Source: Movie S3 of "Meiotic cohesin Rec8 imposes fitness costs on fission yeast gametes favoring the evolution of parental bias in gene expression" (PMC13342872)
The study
The authors use fission yeast (Schizosaccharomyces pombe), whose two mating types, P (h+) and M (h-), look alike, to ask what each partner's copy of the rec8 gene contributes during sexual reproduction. Heterothallic strains, which make gametes of one mating type only, are crossed so that rec8 can be deleted in either parent.

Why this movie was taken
It follows chromatin in four crosses, one per row. From top: both parents rec8+; h- (M) parent rec8Δ; h+ (P) parent rec8Δ; both parents rec8Δ. Left column: brightfield (gray). Right column: histone H3 Hht1 fused to RFP (magenta), marking chromatin. Yellow dashed outlines mark a mating pair of interest; magenta arrowheads, added by the authors, point to Hht1-RFP masses. The printed clock (hr:min) is relative to the start of the timelapse and runs from 00:00 to 19:20. Scale bars 2 µm.

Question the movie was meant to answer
How does chromatin behave in the mating pairs over time, and does this differ depending on which parent, if any, lacks rec8?

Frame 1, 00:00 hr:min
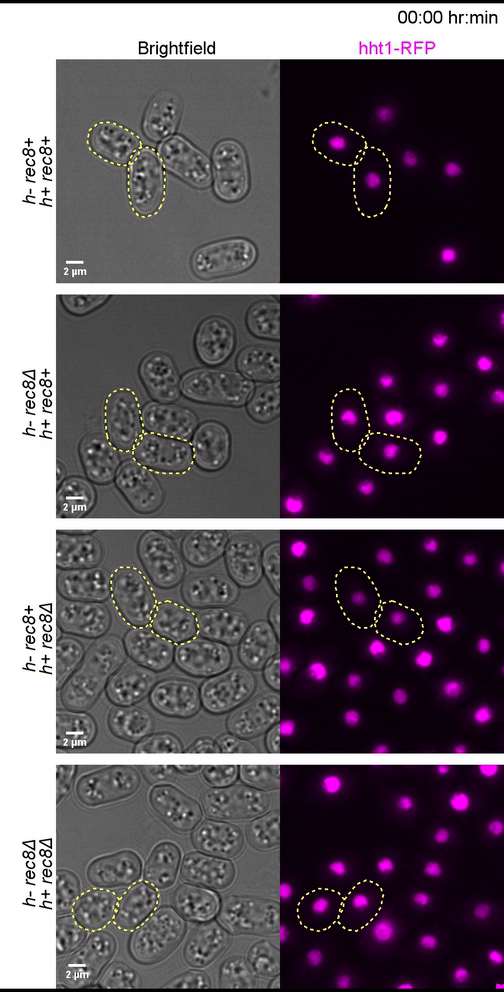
The outlined pairs are haploid fission yeast gametes that have met but show no sign of fusion: in all four crosses each partner keeps its own outline and one compact Hht1-RFP mass, its single interphase nucleus. Both parents evidently carry the tagged histone, so either genome can be followed, but the label cannot tell P from M chromatin. The short, stubby cells fit starvation, which normally halts proliferation and makes P and M cells competent to exchange pheromones.

From other work, partners grow toward each other, dissolve the wall between them and fuse; their nuclei then join (karyogamy). The zygote nucleus sweeps back and forth in "horsetail" movement while homologues pair and recombine, then divides twice to give four spores. Rec8, the meiotic kleisin of cohesin, holds sister chromatids together, supports recombination, and helps sister kinetochores attach to the same pole in meiosis I. Its loss causes missegregation.

After fusion, one wild-type copy might supply the whole zygote. The reciprocal crosses ask whether that holds, or whether one gamete's own Rec8 matters, perhaps before the nuclei unite. At this point no genotype difference is apparent within the pairs. Nuclear brightness varies even between neighbours, probably reflecting histone content, expression or focal depth, so it should not be read as ploidy.

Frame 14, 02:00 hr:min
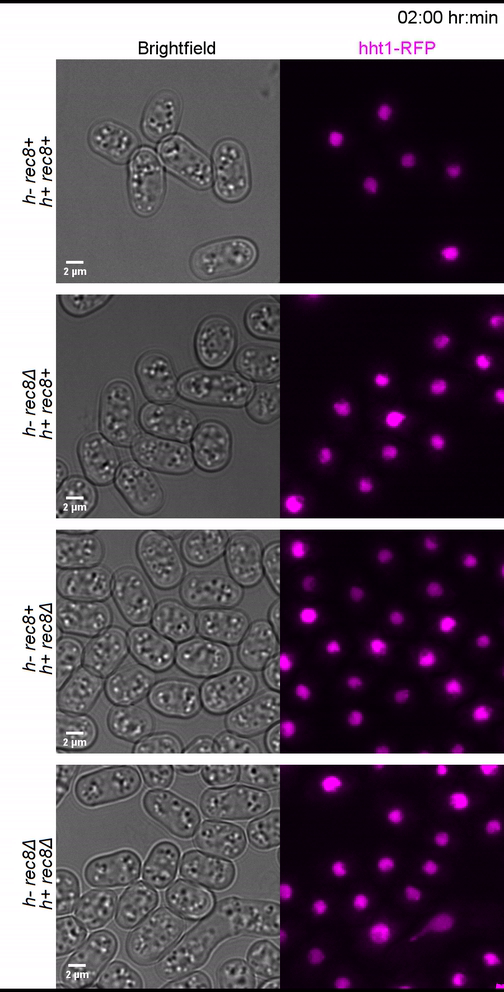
The four pairs outlined at the start are still unfused gametes. Each partner keeps its own wall and a separate, compact Hht1-RFP nucleus, and their small shifts show no approach toward karyogamy. Two hours without progress, even in the rec8+ × rec8+ cross, probably reflects the slow pheromone signalling and wall remodelling that precede fusion, so it says nothing yet about Rec8.

A neighbouring, non-outlined pair in the double rec8Δ cross is further ahead. Its cells now form one long zygote. Two chromatin masses lie near each other at about 01:20, and one larger, elongated mass replaces them by 01:40, consistent with karyogamy. By 02:00 that mass is drawn into a teardrop with a thin tail, the shape expected when dynein and microtubules pull telomere-clustered chromosomes from the spindle pole body in horsetail movement. If so, nuclear fusion and entry into meiotic prophase do not require Rec8 from either parent, though one zygote cannot show whether pairing or timing is normal.

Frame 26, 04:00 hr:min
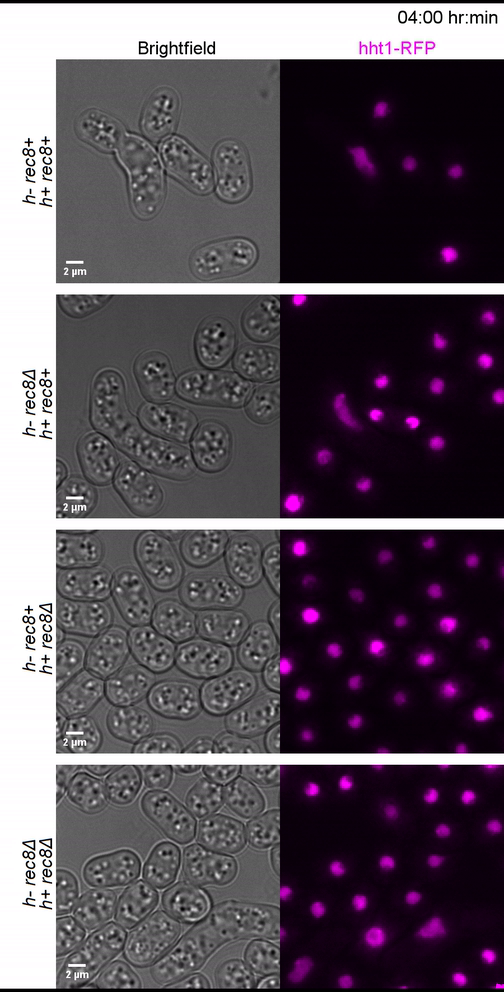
Two more pairs have become zygotes and entered what looks like horsetail movement. In the M rec8Δ × P rec8+ cross, the two Hht1-RFP masses join through a narrow bridge at 02:20, then stretch into a rod that changes length and position along the curved zygote. In the rec8+ cross, the partners' junction opens around 03:00, one mass occupies it by 03:20, and it is elongated by 03:40. Dynein probably drags the chromosomes from the spindle pole body, aligning homologues. Sweeps normally take minutes, so these frames undersample them.

The non-outlined double rec8Δ zygote also keeps reshaping its chromatin, strengthening the earlier horsetail reading. Its compact wedge at 04:00 could be a turning point or the end of sweeping. No fusion is clear in the P rec8Δ cross, but a lag in one field is not a phenotype.

Some neighbours still divide mitotically: single nuclei split in two, and two double-mutant cells then separate into short daughters, probably their last divisions before starvation arrest.

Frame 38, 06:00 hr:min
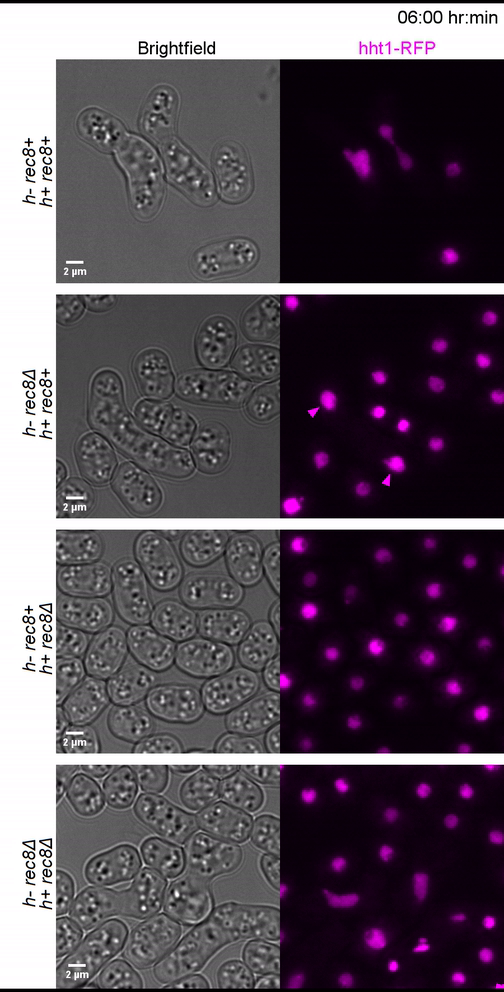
The M rec8Δ × P rec8+ zygote has left prophase and completed a first nuclear division, presumably meiosis I. Its chromatin keeps stretching and shortening until 05:00, condenses by 05:20, is lobed at 05:40, and by 06:00 forms two similar-sized masses far apart (arrowheads). The fast final step fits anaphase spindle elongation. Similar size does not prove that homologues, rather than sister chromatids, separated.

The early double rec8Δ zygote has already gone through both divisions. Its wedge lengthens at 04:10, parts at 04:20 and forms two distant masses by 04:30. Each splits again at 05:10, leaving four by 05:20, so losing both rec8 copies blocks neither division. From 05:50 one of the four carries a separate streak or speck while another is dim and drawn out. These suggest lagging chromatin after the second division, although focus could explain the dimness.

The rec8+ zygote sweeps until 05:20, then gathers into a brighter, irregular mass, probably condensing for meiosis I. Beside it, another pair starts karyogamy, its nuclei joined by a thin bridge. Two more double-mutant pairs have joined nuclei and elongated their chromatin, supporting the view that karyogamy does not need Rec8. The P rec8Δ cross still shows no clear fusion.

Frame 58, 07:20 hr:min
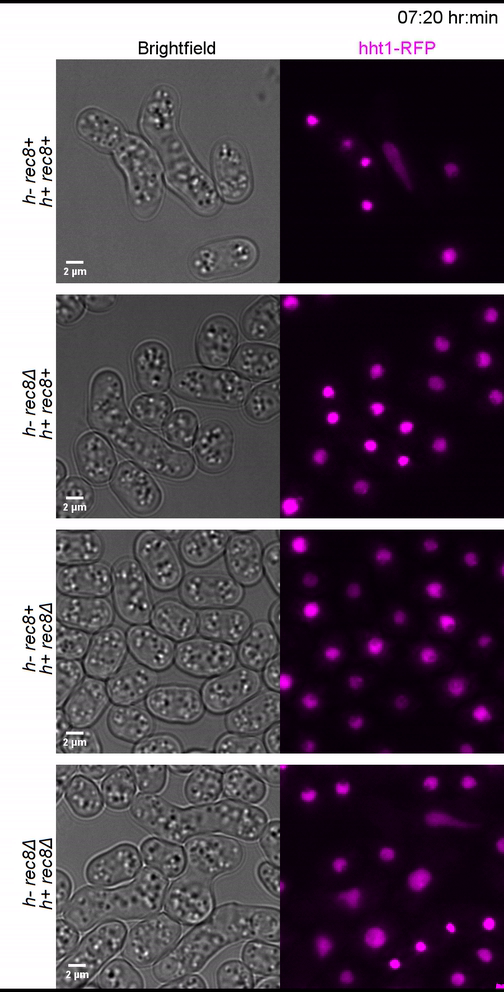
The rec8+ zygote and the M rec8Δ × P rec8+ zygote have both completed two nuclear divisions. The rec8+ chromatin is compact at 06:10, splits into two masses by 06:30, and each of these splits again by 07:10. In the hybrid cross, the two masses become irregular at 06:30 and give four by 06:40. Both zygotes therefore take about 40 minutes between divisions, as expected when meiosis II follows without DNA replication. The hybrid forms four compact masses and no extra fragment, so P-derived Rec8 may suffice here. Hht1-RFP saturates in these bright masses, so it cannot compare their chromatin content or exclude errors involving single chromosomes. One rec8+ mass is dimmer, perhaps because of focus.

The early double rec8Δ zygote, already past both divisions, tidies its products. The speck beside one mass merges with it or falls behind it by about 06:50, leaving four compact bodies. A final count of four therefore does not show that its chromosomes were shared correctly. Another double-mutant pair has fused and formed a tailed, horsetail-like nucleus, as has the second rec8+ pair. The P rec8Δ pairs remain unfused.

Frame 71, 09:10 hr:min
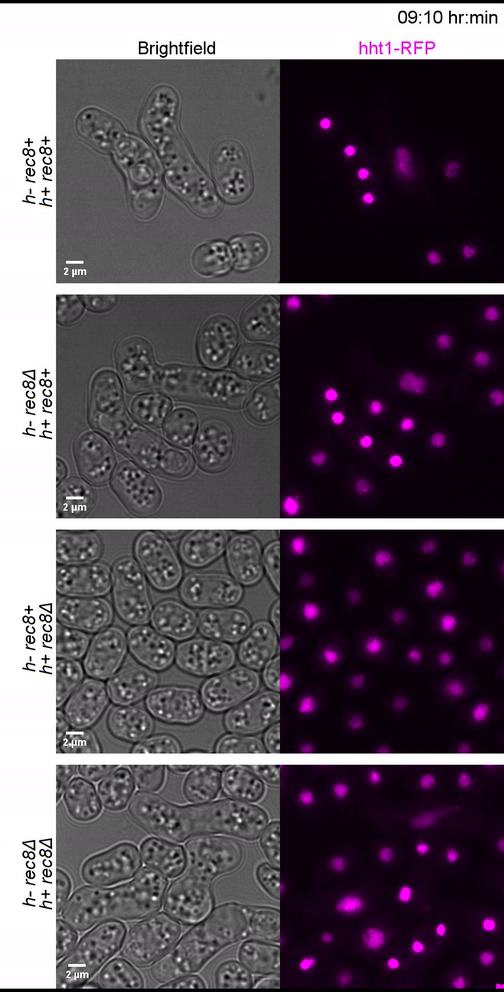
The rec8+ and M rec8Δ × P rec8+ zygotes have finished meiosis and are packaging their products. Each keeps four compact Hht1-RFP masses while rounded outlines appear inside the cell, consistent with spore formation. The rec8+ mass that looked dim now matches its sisters, supporting a focus effect.

A double rec8Δ zygote divides unevenly. Its chromatin elongates at 07:40 and is in two separated masses by 07:50. About 50 minutes later, at 08:40, one splits into two products, the second blurred at first but compact by 09:10. The other draws out at the same time yet stays a single larger, oblong mass, with only a faint speck beside it from 08:50. Without Rec8, unequal segregation would be expected, but a delayed second split or one along the line of sight could look similar. Another double mutant still sweeps a tailed nucleus, and a third condenses.

The second rec8+ zygote shortens its horsetail nucleus after 08:30, probably approaching meiosis I, and another M rec8Δ × P rec8+ pair undergoes karyogamy. In the P rec8Δ cross, one cell divides mitotically; no pair has clearly fused.

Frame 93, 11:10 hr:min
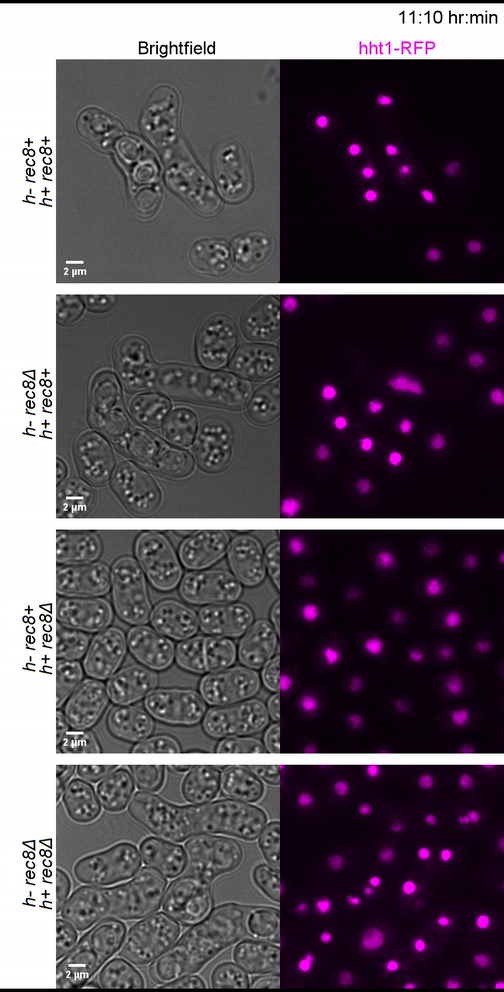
The double rec8Δ zygotes now clearly missegregate chromatin, though they keep the meiotic timetable. Two make a first division into two well-separated masses, by 09:30 in one and 10:00 in the other. About 50 minutes later, each breaks up into roughly five unequal masses, some of them very small. From other work, rec8Δ cells part sister chromatids at meiosis I in an orderly, mitosis-like way, because residual Rad21 cohesin still holds centromeres [PMC10917647]. That fits the clean first division here, and it leaves single chromatids without a partner to orient them in meiosis II. The small masses are probably such laggards, perhaps destined for separate micronuclei. The double mutant that looked uneven at 09:10 keeps its large mass, now rounded, beside two smaller ones and a faint speck two hours later, so a brief delay no longer explains it.

The second rec8+ zygote shows the contrast: it condenses, divides by 10:00, and has four masses by 10:40, one blurred at first, with no extra fragment. Spore walls sharpen in the earlier rec8+ and M rec8Δ × P rec8+ zygotes, while the latter cross's second zygote still sweeps. A P rec8Δ cell completes a septum after its mitosis; no pair there has clearly fused.

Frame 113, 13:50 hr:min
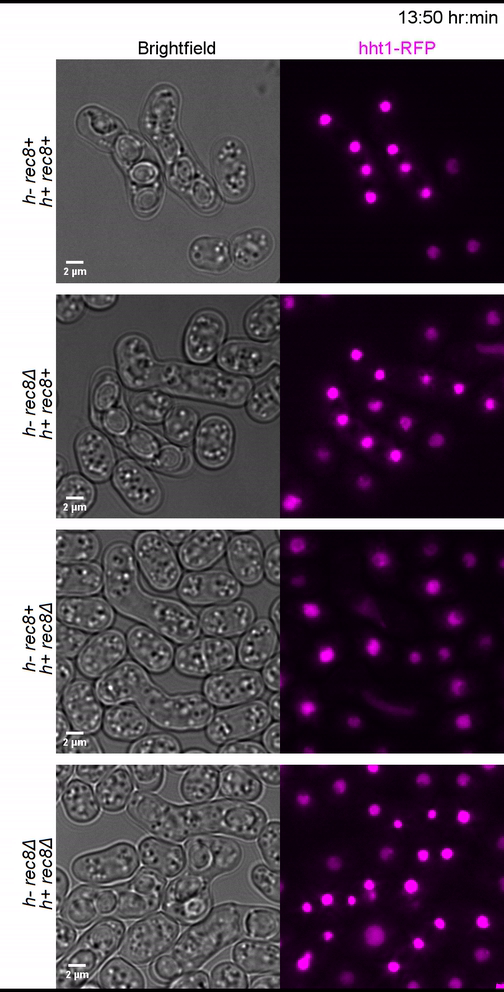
The P rec8Δ cross finally enters the zygotic program. Two pairs open into long zygotes; in one, a thin strand joins the two nuclei at 13:00, and by 13:20 each holds a single faint, drawn-out Hht1-RFP mass. One is a thin, bent streak along its curved zygote at 13:50, as expected for horsetail movement. Missing Rec8 in P therefore does not block fusion, karyogamy or prophase entry. Whether it contributed to the late start cannot be told from one field. Segregation here remains untested.

The second M rec8Δ × P rec8+ zygote completes both divisions. Its chromatin parts across a bridge at 11:50, forms two separate masses by 12:00 and four by 12:40. One stays smaller and dimmer, so slight unevenness or a focus effect is possible, but it does not fragment.

The double rec8Δ zygotes keep unequal masses (about six arrowheads mark one at 11:20), although neighbouring specks appear to merge or overlap later. Rounded, spore-like outlines nevertheless emerge around some, suggesting that packaging proceeds despite missegregation. The second rec8+ zygote is also forming spores around four compact nuclei.

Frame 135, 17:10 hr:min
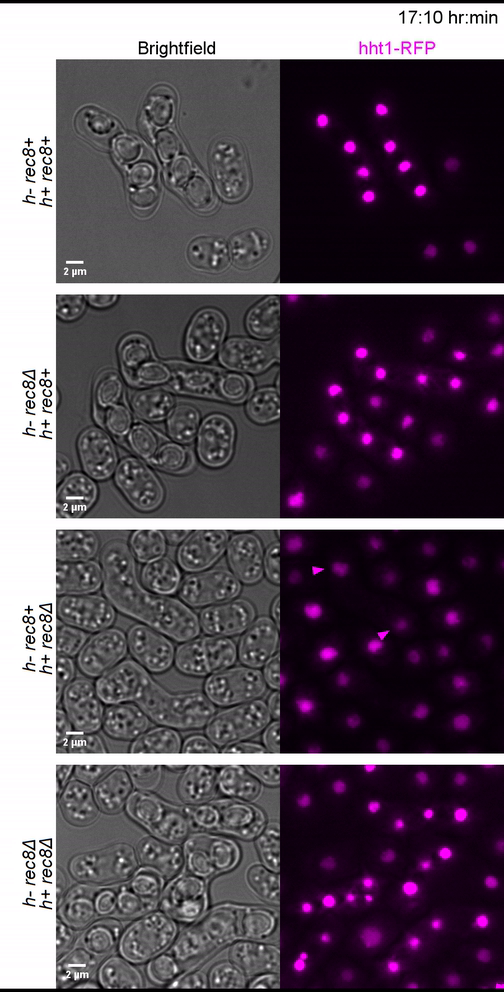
Both P rec8Δ zygotes leave prophase and complete a first nuclear division, so losing P's copy blocks neither horsetail-like movement nor entry into division. Their Hht1-RFP chromatin stays drawn out through 15:00, then shortens, and in the upper zygote it is a compact, lobed mass by 16:20–16:30. Both stretch at 16:40 and each has two well-separated masses at 16:50 (arrowheads mark the upper pair later). Parting within about 20 minutes fits spindle elongation. From karyogamy to this division the zygotes take a little under four hours, within the three to four hours seen in the other crosses, so they started late but did not run slowly. The masses are faint but broadly similar, which cannot show whether homologues or sister chromatids separated. The second division will be more informative, since the double mutants fragmented there. A neighbour in this cross still divides mitotically at about 14:30.

The second M rec8Δ × P rec8+ zygote forms clear spore outlines around three nuclei. Its fourth nucleus, now only slightly dimmer than its sisters, gains a fainter oval outline by 16:40, consistent with a later or out-of-focus spore. Double rec8Δ zygotes also develop sharper spores, unequal in size, consistent with packaging of unbalanced chromatin.

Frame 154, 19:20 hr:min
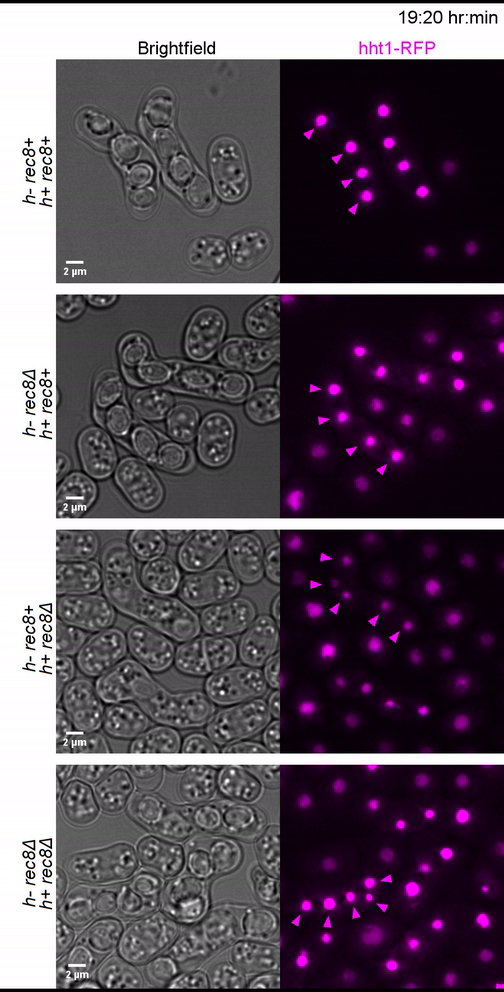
The upper P rec8Δ × M rec8+ zygote missegregates chromatin at its second division. Its two Hht1-RFP masses draw out at 17:30 and give way by 17:40 to five: four of similar brightness and a fifth with roughly half their signal (arrowheads). All five persist to 19:20, so they are unlikely to be a passing anaphase stage. In the lower zygote, the masses elongate at 17:20 and four are separate by 17:30. They end about twofold different in brightness, and one trails a faint speck from about 18:50, so this zygote too may be mildly abnormal. Faint rounded outlines just start to appear in both.

The reciprocal crosses now differ: M rec8Δ × P rec8+ keeps four compact masses, whereas the marked P rec8Δ zygote carries an extra one, a milder version of the double mutant's five unequal masses. M's rec8+ copy evidently did not fully substitute here. In companion movies of this study, Rec8-sfGFP appears in a P nucleus before fusion, while Rec8 from the M allele alone is still faint when replication foci form. Too little early Rec8 is therefore a plausible cause, though this movie does not show it, and two zygotes cannot establish frequency.

The rec8+ spores remain stable, and the fourth nucleus of the second M rec8Δ zygote keeps its oval outline.

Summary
Starved P and M fission yeast gametes fuse, unite their nuclei and carry one zygote nucleus through horsetail movement, two divisions and spore formation. Rec8 cohesin normally holds sister chromatids together through meiosis I so that both divisions are orderly. All marked pairs began as unfused gametes with separate Hht1-RFP nuclei (00:00). By 04:00 the rec8+ and M rec8Δ × P rec8+ pairs had fused and carried elongated, moving chromatin. They divided by about 06:30 and 06:00, reached four masses by 07:10 and 06:40, and then formed spores. Double rec8Δ zygotes also fused and swept. Four made their first division, at about 04:20, 07:50, 09:30 and 10:00. The last two broke into about five unequal masses some 50 minutes later; the others gave four masses, one with a passing speck, or one oversized mass beside two smaller ones. The P rec8Δ zygotes fused last, at about 13:00, divided at 16:50, and the upper one had five masses by 17:40. Fusion, karyogamy and entry into both divisions therefore do not require Rec8, whereas even chromatin partition does.

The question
The movie answers partly, and the marked pairs differ. At 19:20, rec8+ and M rec8Δ × P rec8+ zygotes each hold four compact masses, unchanged in number since 07:10 and 06:40. The marked P rec8Δ zygote holds five: four similar and one with about half their signal, milder than the double mutant's five unequal masses. Losing Rec8 from P thus appears more harmful than losing it from M, so M's intact copy does not fully compensate. Limits remain: only two P rec8Δ zygotes divide, the second giving four masses of uneven brightness with one trailing a speck, and the movie ends as their spores begin. Brightness saturates in the other three crosses, so only the number of masses compares safely there. Hht1-RFP cannot identify chromosomes, and Rec8 itself is not visible.

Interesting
1. Packaging tolerates missegregation. Double rec8Δ zygotes form unequal, spore-like outlines around uneven chromatin (13:50–19:20). From other work, forespore membranes start at the spindle pole body [PMC5973557], so they may follow poles rather than chromatin content. I am fairly sure of the outlines, unsure of the cause. Test: image Psy1 and a spindle pole body marker with Hht1, then assay spore viability.

2. Meiotic timing looks the same in all crosses. Karyogamy to first division takes about three to four hours, and the second follows 40–50 minutes later, even where chromatin then fragments. Timing may depend little on Rec8, with checkpoints delaying it only briefly. Confidence is moderate, given few zygotes and 10-minute sampling. Test: time spindles with tubulin and securin reporters, with and without Mad2.

3. P rec8Δ pairs fused many hours later than the first pairs in the other crosses, yet ran through meiosis at the usual pace, so their delay lies before fusion. Cells there still divided mitotically at about 08:40 and 14:30. Less complete starvation or crowding is likelier than a Rec8 effect, since double mutants fused early. Confidence in a genotype effect is low. Test: mix differently marked crosses on one pad and score fusion times.

